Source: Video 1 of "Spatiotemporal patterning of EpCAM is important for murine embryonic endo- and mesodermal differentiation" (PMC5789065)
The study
The authors ask when and where the cell adhesion molecule EpCAM is expressed in early mouse development, and test what raising or removing it does to the differentiation of mouse embryonic stem cells (ESC) grown as three-dimensional embryoid bodies.

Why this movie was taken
It is part of the basic description of the culture model, made to examine live tissue after spontaneous differentiation. The text links it to E14TG2α ESC, with no EpCAM manipulation mentioned. Cells were grown in hanging drops without LIF, then in low-attachment plates, then in standard 96-well plates (the supplement and Methods differ on the transfer days), and observed at day 10. One area of one embryoid body is shown. It appears to be plain transmitted light with no fluorescent marker; the pink tint is not described as a stain. Single panel: a round bright field on black, whose position shifts slightly between the first and last frames. There is no clock or scale bar; frame interval and magnification are not stated. Embryoid bodies averaged about 466 µm across at day 10.

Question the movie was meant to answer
Does the tissue in this area show any movement of its own at day 10, and if so, where and with what timing?

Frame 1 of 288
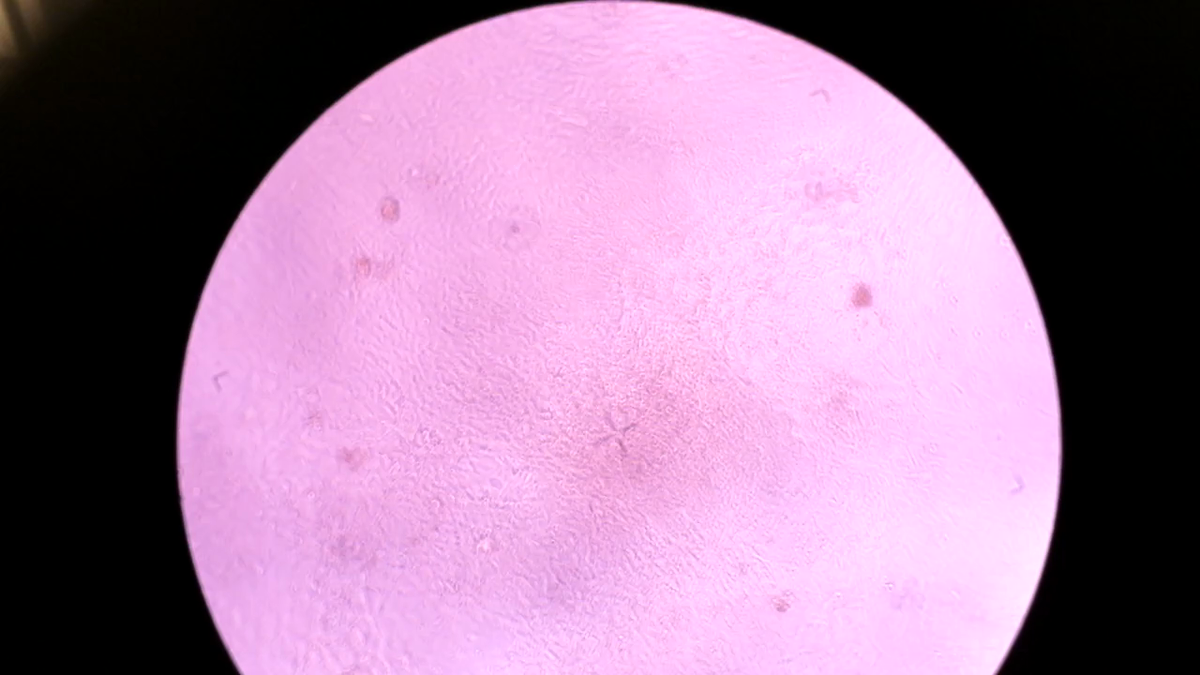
Mouse embryonic stem cells lose the LIF signal that holds them pluripotent and, once aggregated in hanging drops, begin differentiating into derivatives of all three germ layers. When such an embryoid body settles on an adhesive culture surface, its outer cells usually crawl out and flatten into a sheet around a thicker core. This area fits that stage: a dense, finely textured region, probably several cell layers deep, gives way to a thinner, paler sheet where many cells look elongated and locally aligned, as spreading mesenchymal or fibroblast-like cells often are. The compact dark bodies scattered over the sheet may be small cell clumps or rounded, dying cells.

In other embryoid bodies of about this age, some mesodermal cells have become cardiomyocytes. Their pacemaker-like cells depolarise spontaneously, calcium enters and is released from internal stores, and myosin pulls on actin in immature sarcomeres; gap junctions spread the excitation so that neighbours shorten together. Rhythmic, local tugging would therefore be a functional sign of cardiac differentiation, whereas crawling would be far slower and non-rhythmic.

At this moment the tissue looks attached and largely continuous, but transmitted-light contrast does not identify cell types, and one frame cannot tell whether any patch contracts. Movement must also be separated from shifts of the whole field.

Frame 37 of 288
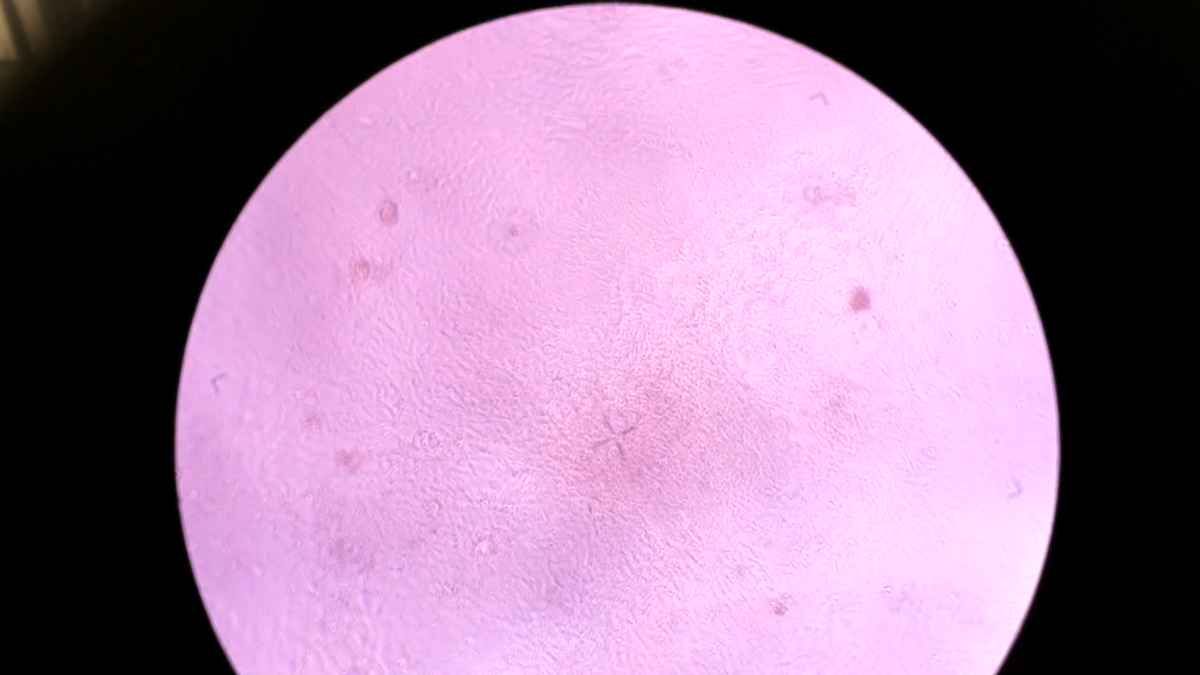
The dense core contracts in brief pulses and relaxes in between. Its centre and an adjoining patch darken and look more compact around frame 7, return to the paler resting look by frame 13, darken again around frame 32 and have relaxed by frame 37, so the start and end of this interval look alike.

Shortening cells bunch up and thicken the tissue, so less light passes through. At each pulse the centre loses about a tenth of its area and the adjoining patch about 7 to 8 percent, so the patch probably shortens itself; a patch merely pulled from one side would be stretched. The core's far flank, on the side away from the patch, shortens most about three frames later, at frames 10 and 35, when the centre has largely relaxed. This fits cardiomyocyte-like cells in which calcium rises drive actin-myosin shortening, with later activation or slower relaxation in the flank.

The small bodies nearest the core are tugged slightly inward, while the large dark body farther out hardly moves apart from the slight shift of the whole field. Two pulses about 25 frames apart suggest a rhythm without yet establishing one.

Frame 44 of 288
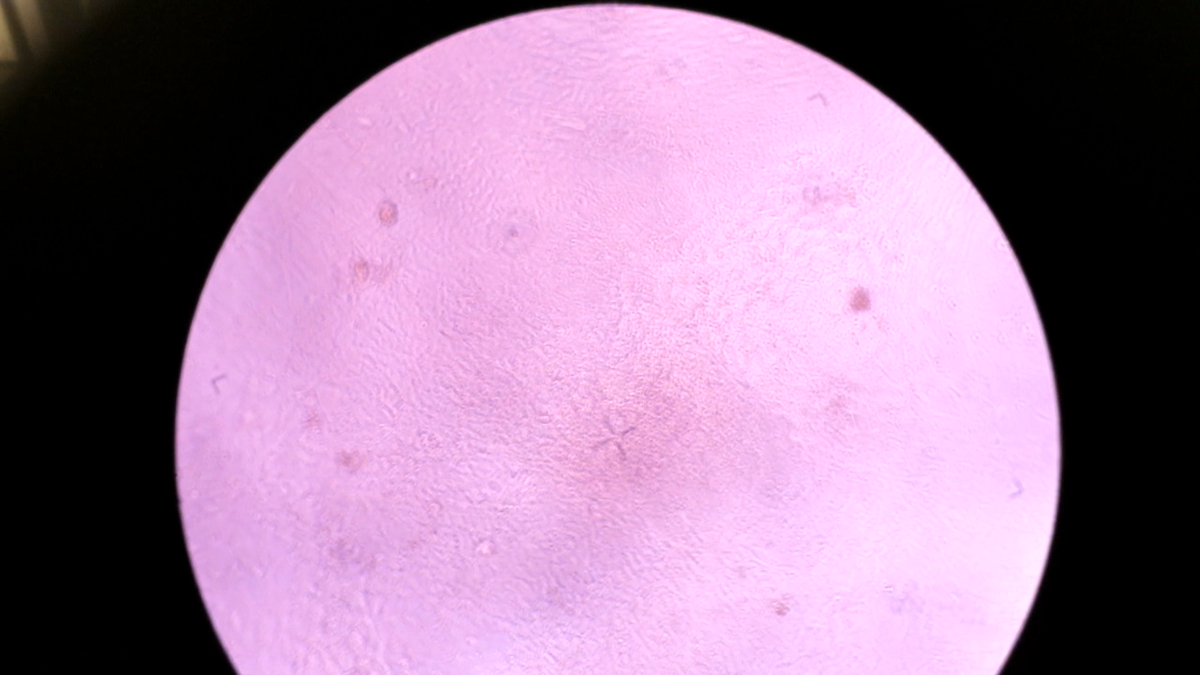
The dense core stays relaxed throughout this interval. Its centre and the adjoining patch keep their pale resting look from frame 37 to 43 and do not darken again. At frame 44 the fine texture softens, but it does so in the outgrowth as well as the core, so focus or video quality explains it better than shortening cells. The dark bodies and the outgrowth keep their places.

A quiet stretch this long after the pulse at frame 31 fits brief contractions separated by longer rests. If the core is cardiomyocyte-like, its cells have probably pumped calcium back into stores or out of the cell, leaving the myosin idle. In beating cells of this kind, pacemaker-like cells meanwhile drift slowly back toward the firing threshold, which sets the length of the pause; nothing here shows that voltage change. If the spacing of about 24 frames holds, the next pulse should come near frame 55, a direct test of whether this is a rhythm.

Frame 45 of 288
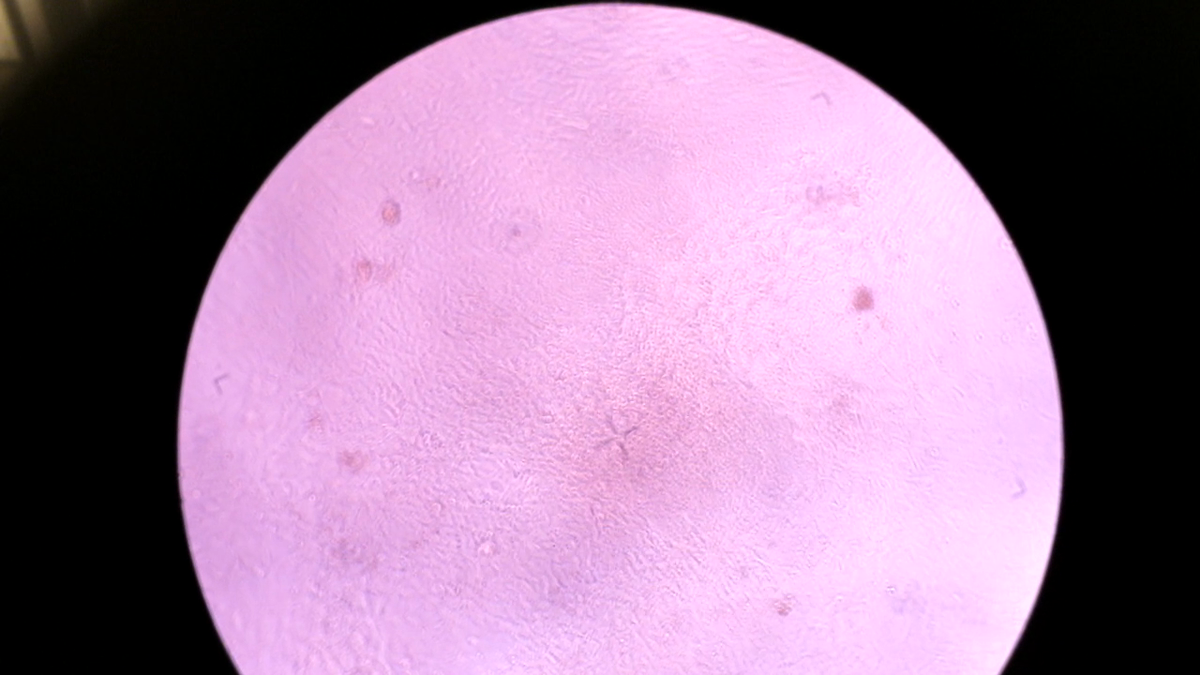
The tissue shows no movement of its own over this single-frame step, and the dense core still looks relaxed. The dark bodies, the outgrowth and the core all shift sideways by about the same small amount as the edge of the round field, so the camera view moved and the cells kept their places relative to one another. A contracting patch would instead draw nearby cells toward itself while distant outgrowth stayed put.

Fine texture looks slightly crisper in both core and outgrowth, which supports the earlier reading that the softening at frame 44 was optical or video-related.

The quiet state now extends from frame 37 to 45. It remains compatible with rest between beats in a cardiomyocyte-like patch, but one unchanged frame neither confirms a rhythm nor reveals the cells' calcium or voltage. The possible pulse near frame 55 is still untested.

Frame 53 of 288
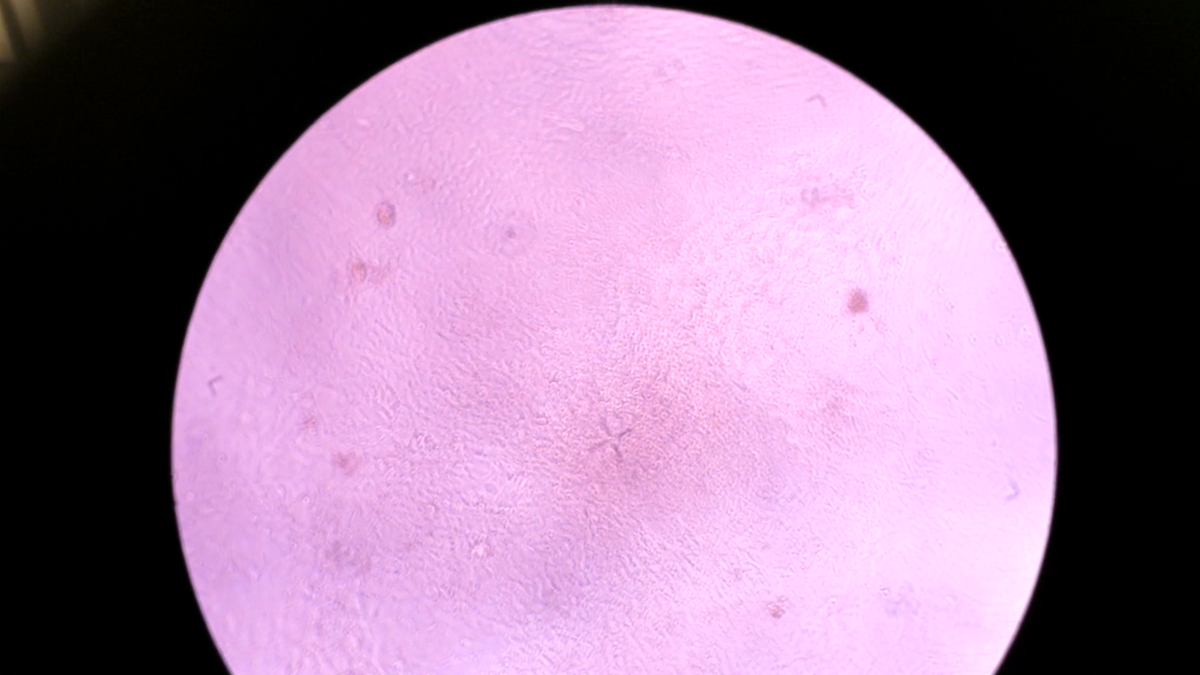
The embryoid body stays mechanically quiet, with no contraction visible in the core or outgrowth. The dark bodies, the core and the fixed optical marks all shift together by the same small amount, mostly between frames 50 and 53. The camera therefore moved relative to the microscope, while the cells held their positions. A shortening patch would have pulled the tissue next to it closer while the distant sheet stayed still, and the spacing between the core and the dark bodies does not change in that way.

The core's centre also shows no clear darkening like that at frames 7 and 31, so the visible rest now runs from frame 37 to 53. If these are cardiomyocyte-like cells, cytosolic calcium is probably still too low to engage myosin, and any pacemaker depolarisation would be invisible in transmitted light. This pause agrees with the suggested spacing of about 24 frames but does not confirm it, because the expected pulse near frame 55 has not yet been reached.

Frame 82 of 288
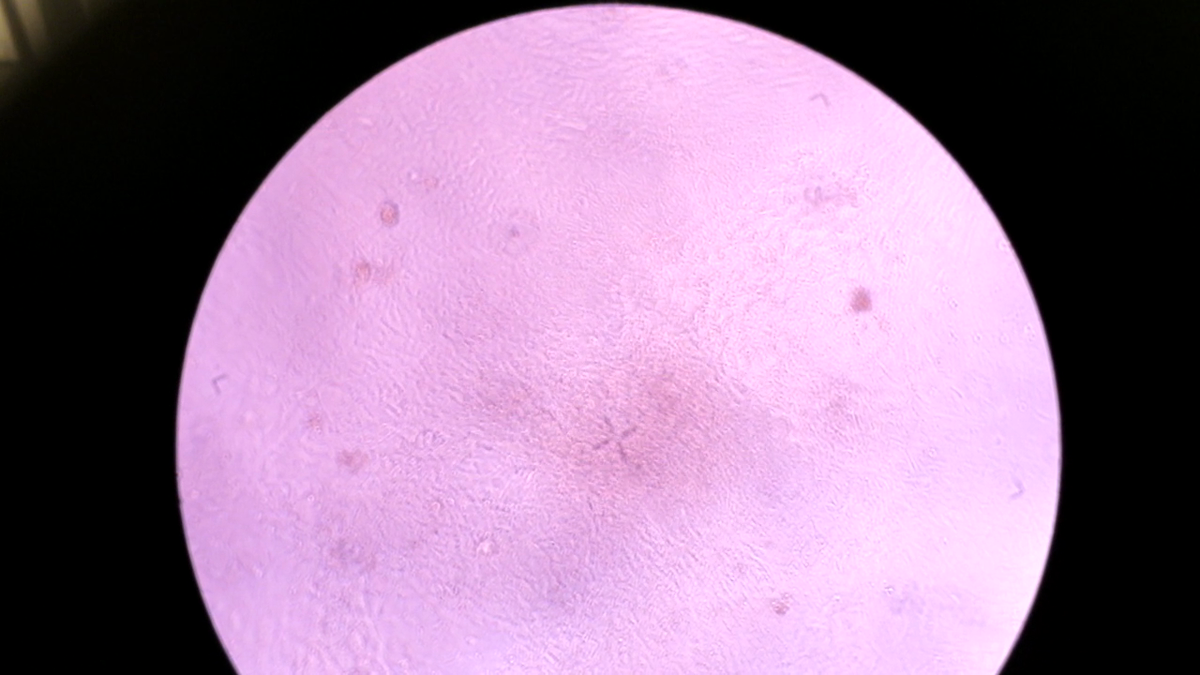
The dense core contracts again in the same two places, now with a repeating rhythm. Its centre and the adjoining patch are darker and more compact at frame 58, pale and relaxed from frame 63 to 77, then dark again at frame 82. The predicted pulse near frame 55 therefore came about on time, beginning around frame 56. The contractions peak near frames 7, 32, 58 and 82, or 24 to 26 frames apart.

Brief shortening with longer rests, repeated at a steady interval, is what spontaneously pacing cardiomyocytes would produce. Each firing probably raises calcium and engages myosin, and calcium removal then lets the tissue relax before the next firing. Slow crawling or a change in lighting would not give such local, reversible compaction. In both beats the centre shrinks by about 9 percent in area and the adjoining patch by about 7 to 8 percent, and the patch starts only a fraction of a frame later. Both probably shorten actively, which favours a shared trigger through gap junctions. At frames 60 to 61 the core's far flank is still shortened while the centre lets go. The outgrowth farther away shows no clear beat. Without a frame interval, the rhythm cannot be converted to a beating rate.

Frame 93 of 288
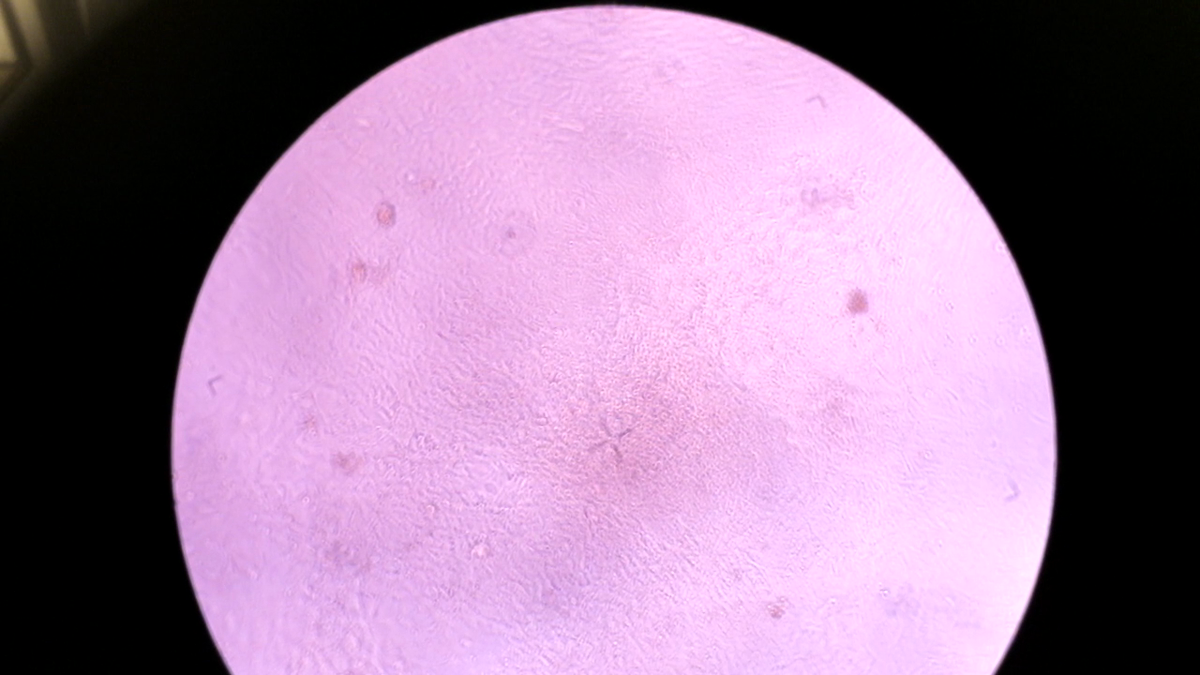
The dense core relaxes from its fourth visible contraction in sequence, then rests. Its centre and the adjoining patch are dark at frames 82 and 83 and fade at 84, and the centre is back to its resting look at 85. The core's far flank does the opposite: it darkens and shortens most at frames 84 to 85 and lets go only by about 87 to 88. The whole area then stays relaxed through frame 93. Part of the tissue is therefore still shortened when the first part has finished.

Such an order fits excitation that reaches the flank later, but the flank's cells could instead contract and relax more slowly. In cardiomyocytes, relaxation follows when SERCA pumps calcium back into the sarcoplasmic reticulum and the sodium-calcium exchanger exports some, so calcium leaves troponin and myosin can no longer engage actin. The stretched matrix and neighbouring cells probably help pull the tissue back to its resting shape.

Small bodies in the outgrowth next to the core had been tugged slightly inward at the beat and return, while the large dark body farther out follows almost only the drift of the whole field. If the rhythm holds, the next contraction should come around frames 106 to 109.

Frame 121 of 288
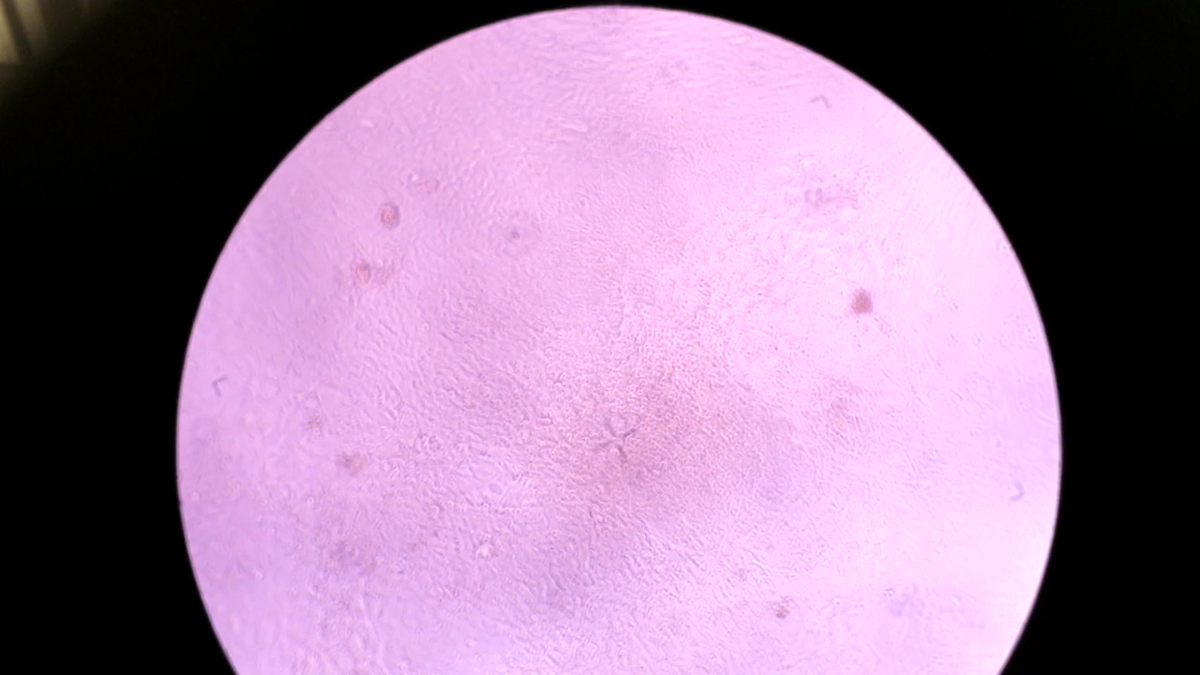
The dense core contracts a fifth time, again on schedule. It is at rest from frame 93 to 102, its centre and the adjoining patch are dark and compact at frame 107, and both are pale again by 112 and stay so to frame 121. The core's far flank again peaks about three frames later, near frame 110. The contractions so far (7, 32, 58, 82, 107) average 25 frames apart, with no skipped or extra beat.

Such regularity is what a dominant pacemaker would give. In early cardiomyocytes, inward currents and calcium release from stores together carry the membrane back to threshold after each beat. That mechanism is inferred here. Each shortening fits within fewer than ten frames, so the cells spend most of the cycle relaxed, with time to clear calcium.

The tissue around the core is drawn toward it, and a small body next to it moves slightly inward, while the large dark body farther out hardly moves, so a focus change or camera shift does not explain the pulse. The adjoining patch shrinks by about 7 to 8 percent in area, close to the centre's 9 percent, which favours coupled, active shortening in both over passive pulling. The next beat should fall around frames 131 to 134.

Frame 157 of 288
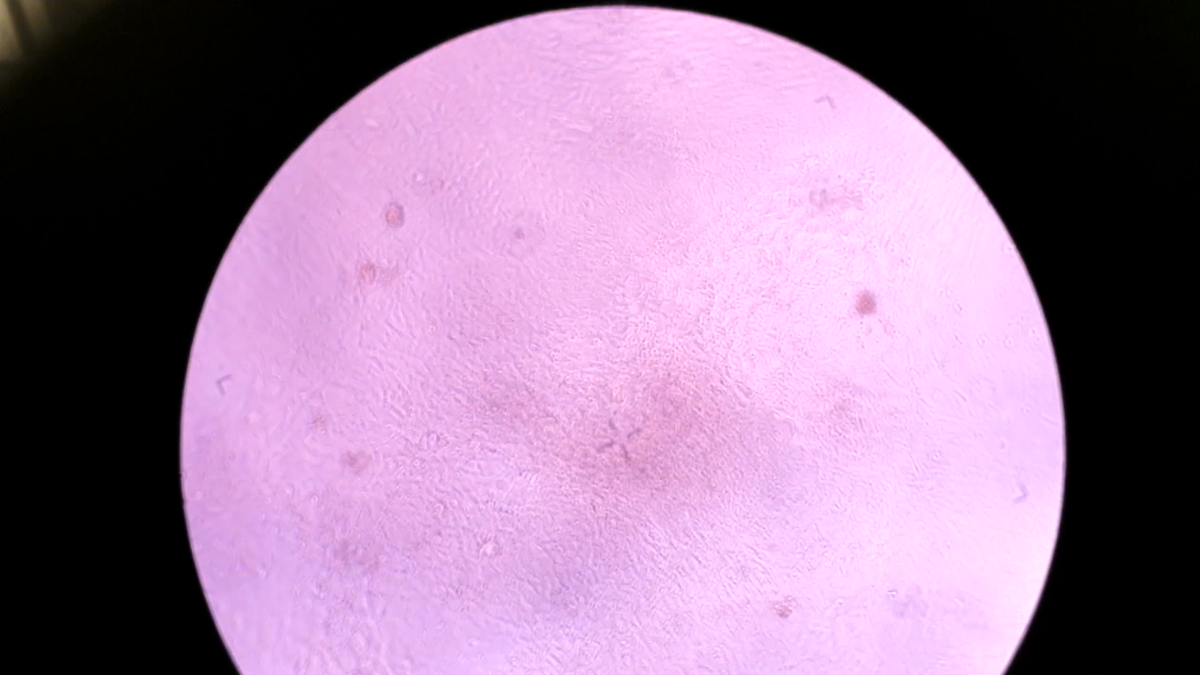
The dense core contracts twice more on schedule, so its pacemaker keeps firing with no sign of slowing or dropped beats. The centre and the adjoining patch are pale at frame 127, contract most near frame 131, and by 133 the centre is already letting go while the patch is still dark. They are relaxed from 139 to 151, then contract again with a peak near frame 156. The seven contractions average 25 frames apart.

The centre shrinks by almost the same amount, about a tenth of its area, in both beats and returns to the same pale state, so tension does not visibly build up and the shortening does not fade; calcium is probably cleared fully each time. This steadiness favours cardiomyocytes: in embryoid bodies, skeletal muscle cells usually appear later and twitch less regularly. Smooth muscle can also contract rhythmically, and without a marker or time scale it cannot be excluded from the movement alone.

The same area takes part in both beats, as expected of a fixed contractile tissue, and the core's far flank reaches its peak about three frames after the centre in the beat at 131. The large dark body in the outgrowth mainly follows the field drift. The next beat should come near frame 181.

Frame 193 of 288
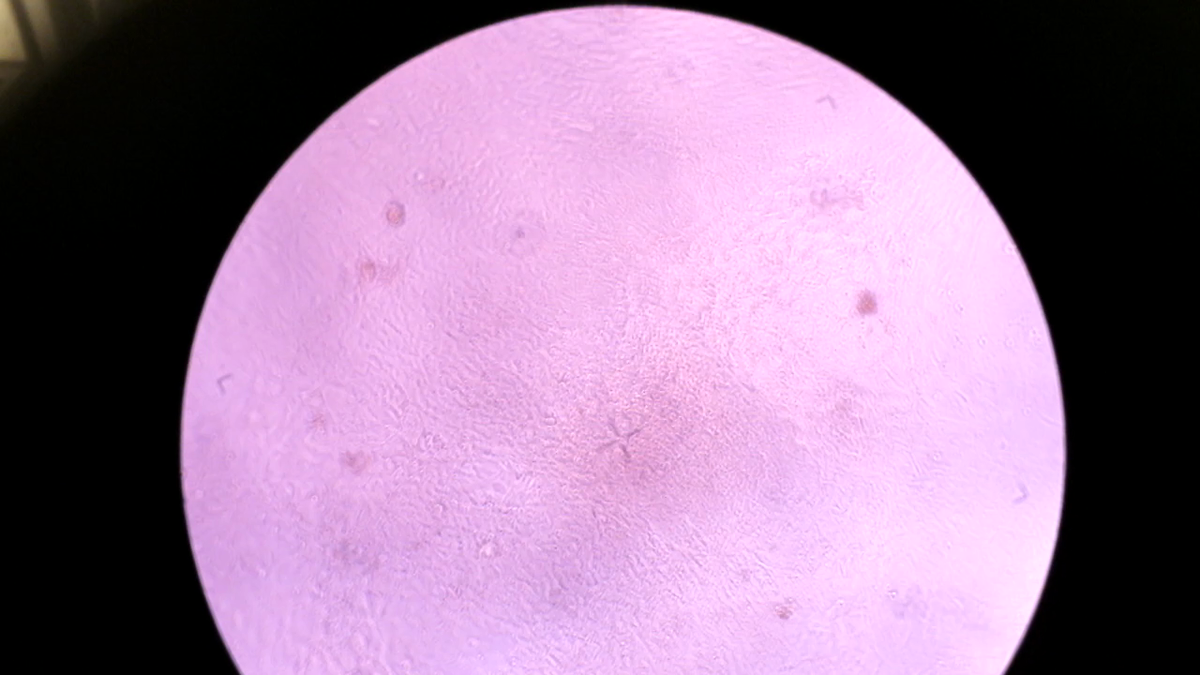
The dense core relaxes from the beat that peaked near frame 156, rests, and contracts for the eighth time at frames 180 to 181, almost exactly when predicted. Both patches are pale from frame 163 to 175, darken together at 180 to 181, and have relaxed again by 187, staying so at 193. Spacing still averages about 25 frames, so the presumed pacemaker shows no drift.

The core's far flank shortens too, but later, reaching its peak near frames 159 and 183 when the centre is already letting go. The tissue just outside the contracting area behaves differently: at frame 180 it is drawn toward the core and stretched, by about 4 percent in area on one side and 2 percent on another. Shortening cells would shrink, so this rim is being pulled passively. The movement fades over a short distance, since small bodies next to the core move only slightly and the large dark body in the thin sheet almost keeps its place. Adhesion to the plate, along with slack in the thin sheet, probably absorbs the rest. The next beat should come near frame 205.

